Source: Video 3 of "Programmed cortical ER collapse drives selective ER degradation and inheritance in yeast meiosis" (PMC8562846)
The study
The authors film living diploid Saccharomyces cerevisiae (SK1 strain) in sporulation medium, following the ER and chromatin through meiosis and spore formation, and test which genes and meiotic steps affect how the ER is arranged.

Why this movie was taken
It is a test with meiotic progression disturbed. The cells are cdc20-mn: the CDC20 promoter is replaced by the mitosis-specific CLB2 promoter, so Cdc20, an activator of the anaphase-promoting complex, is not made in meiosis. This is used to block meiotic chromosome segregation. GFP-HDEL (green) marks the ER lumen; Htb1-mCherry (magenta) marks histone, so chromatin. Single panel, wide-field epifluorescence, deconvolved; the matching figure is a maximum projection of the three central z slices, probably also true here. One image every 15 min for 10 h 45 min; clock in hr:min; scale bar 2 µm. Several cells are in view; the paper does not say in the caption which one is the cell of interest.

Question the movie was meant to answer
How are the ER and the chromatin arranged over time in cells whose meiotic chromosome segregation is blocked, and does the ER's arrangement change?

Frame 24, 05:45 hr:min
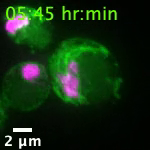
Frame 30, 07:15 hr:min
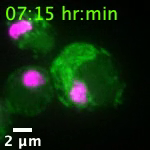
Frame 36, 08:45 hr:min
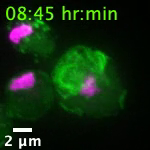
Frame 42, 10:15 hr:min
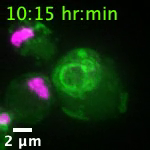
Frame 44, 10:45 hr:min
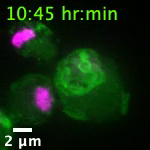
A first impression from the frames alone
Collapsed ER makes a smooth body with one large ring and several small loops. Frames: by 09:30 the ER has a sharp rounded outline with small round dark-centred compartments along its rim. By 10:00 to 10:15 a ring near the size of the earlier nucleus lies beside smaller loops, and it breaks into folds by 10:45. Histone haze is not lastingly enriched in the ring. Inference: these may be ER sheets wrapped around vesicles, vacuole fragments or lipid droplets, a distorted nuclear envelope, or ER enclosed by prospore membrane without divided nuclei. The last would mean that packaging can proceed without segregation.

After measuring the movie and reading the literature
Undivided yeast cell packs ER into one ball
In one yeast cell whose chromosomes were blocked from separating, the collapsed ER rounded up into a smooth ball about 5 µm wide with one nucleus-sized ring and small loops, possibly one large spore, while the compact chromatin signal went out of view and only a weak red haze was left in the ball.

First, the limits: this is one cell, in the only cdc20-mn movie, with no membrane, pore, vacuole or viability marker and only about three projected slices. What the structures are cannot be tested here.

In cdc20-mn cells chromosomes cannot separate, yet later steps of the meiotic programme may run on. The first reader noticed that the collapsed ER ends as a smooth body with one large ring and smaller loops. In this 1 of 1 cell that is real. The lobed ER mass becomes round between frames 37 and 38 (circularity 0.71 to 0.90) and stays so, 4.6-4.9 µm across, with ER patches left at the old cell edge. The ring is 2.5-2.6 µm wide in frames 39-43 and most complete in 40-43; most early fits of this cell's nuclear envelope gave 2.7-3.0 µm. By eye it is folded in frame 44.

Compact histone signal goes out of view at frames 37-38 while both neighbours stay sharp. About half of the red above baseline remains, as a haze mostly in the body. It is stronger in the ring in 38-40, barely so in 41-43 and not in 44.

The best reading is one oversized spore-like compartment: a prospore membrane closing round the undivided nucleus and most of the ER. Rounding at +90 min falls within wild-type closure times. The paper shows a cdc20-mn single spore in Fig. S2H, so packaging without segregation is already reported, though not for this cell: Fig. 1F stops at +60 min.

The ring is perhaps the nuclear envelope. Against that, chromatin lay beside it in frames 33-36 and its red enrichment did not last. ER around a vacuole is a close rival; wild-type spores contain vacuole rings.

The missing chromatin is unexplained. In Fig. S2H the nucleus is compact, and in V1 and V20 compact nuclei persist. Here histone may have dispersed, the cell may have been dying, or the nucleus may have moved out of the slices. The last is favoured by a dip and recovery of compact red in frames 35-36, by the half of the signal that is missing, and by red returning near the top in frame 44.

What is new is small: the inner ER layout of such a body, in one cell. The original full z-stack would show whether a compact nucleus lies above or below; then prospore-membrane, pore and vacuole markers in cdc20-mn would name the ring and loops.

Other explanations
1. Ring is ER around a vacuole or other dark organelle, and the nucleus is outside the three central slices (about 0.35). FOR: lumen red not lasting; compact red dipped to 24,150 in frame 35 and came back to 37,641 in frame 36, as a nucleus moving in z would do; red returns at the top in 44 (smoothed peak 52 at x 92, y 65); WT spores hold Vph1 rings (V10). AGAINST: ring size; red enrichment in 38-40.

2. Dying cell with nuclear breakdown and ER vesiculation (about 0.2; can overlap). FOR: compact histone lost in 15-30 min, haze spreads over the body. AGAINST: ER lumen marker stays in sharp rings, patches persist, little red elsewhere. Not testable here.

3. Vacuolar lysis (about 0.05). AGAINST: the paper ties loss of cortical ER to lysis; patches persist.

4. Focus or projection artefact for the ER body itself (below 0.05). AGAINST: neighbours sharp, body lasts 7 frames, ring 4-5 frames. For the chromatin loss, projection is a main explanation, not an artefact ruled out.

5. Chromatin-poor nuclear compartment as in King et al. 2019 (about 0.1). FOR: chromatin beside the ring. AGAINST: in WT it lies outside the gametes; here the ring is inside the body.

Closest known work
Nearest: PMC8562846, the source paper (opened). It shows a single spore around an undivided nucleus in cdc20-mn (Fig. S2H). Same mutant, same packaging without segregation. Different: Ist2 marker, compact nucleus, inner ER not shown. Left as new: the ER layout inside such a body (large ring plus loops) and the loss of compact histone from view, in 1 cell.

PMC6711709, King et al. 2019 (opened at search words): excluded nuclear material in WT meiosis II, destroyed at vacuolar lysis; no match for cdc20.
PMC10890087 (opened at search words): review; closure depends on Ama1-APC/C and Cdc15-Sps1, so closure without Cdc20 is plausible (inference).
PMC10577557 (opened at search words): the only hit was a reference, nothing relevant.
PMC7712896, PMC4735346 (abstracts only): fission yeast loses its nucleocytoplasmic barrier in anaphase II. Another species, normal division.
The search was limited to open papers.

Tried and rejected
Whole-field defocus: 2 of 2 neighbours stay sharp. Repeated frames, saturated green: none. Green bleed into red as the whole source of the haze: bright ER gave only 6-8 before. Vacuolar lysis: patches persist. Blurring the frame-34 nucleus gave peaks of 174 to 48 for sigma 4 to 12 px; this ignores deconvolution and slice choice, so it does not decide whether the nucleus moved in z. WT haze: near-chromatin red in V1 is 10-15 against 4-7 further away, contaminated by halo, so not used as proof. V1 chromatin also fades slowly over hours but stays compact. The weak chromatin pixels of frame 43 lie at the left neighbour's edge and are not counted as the nucleus returning; only frame 44 is.

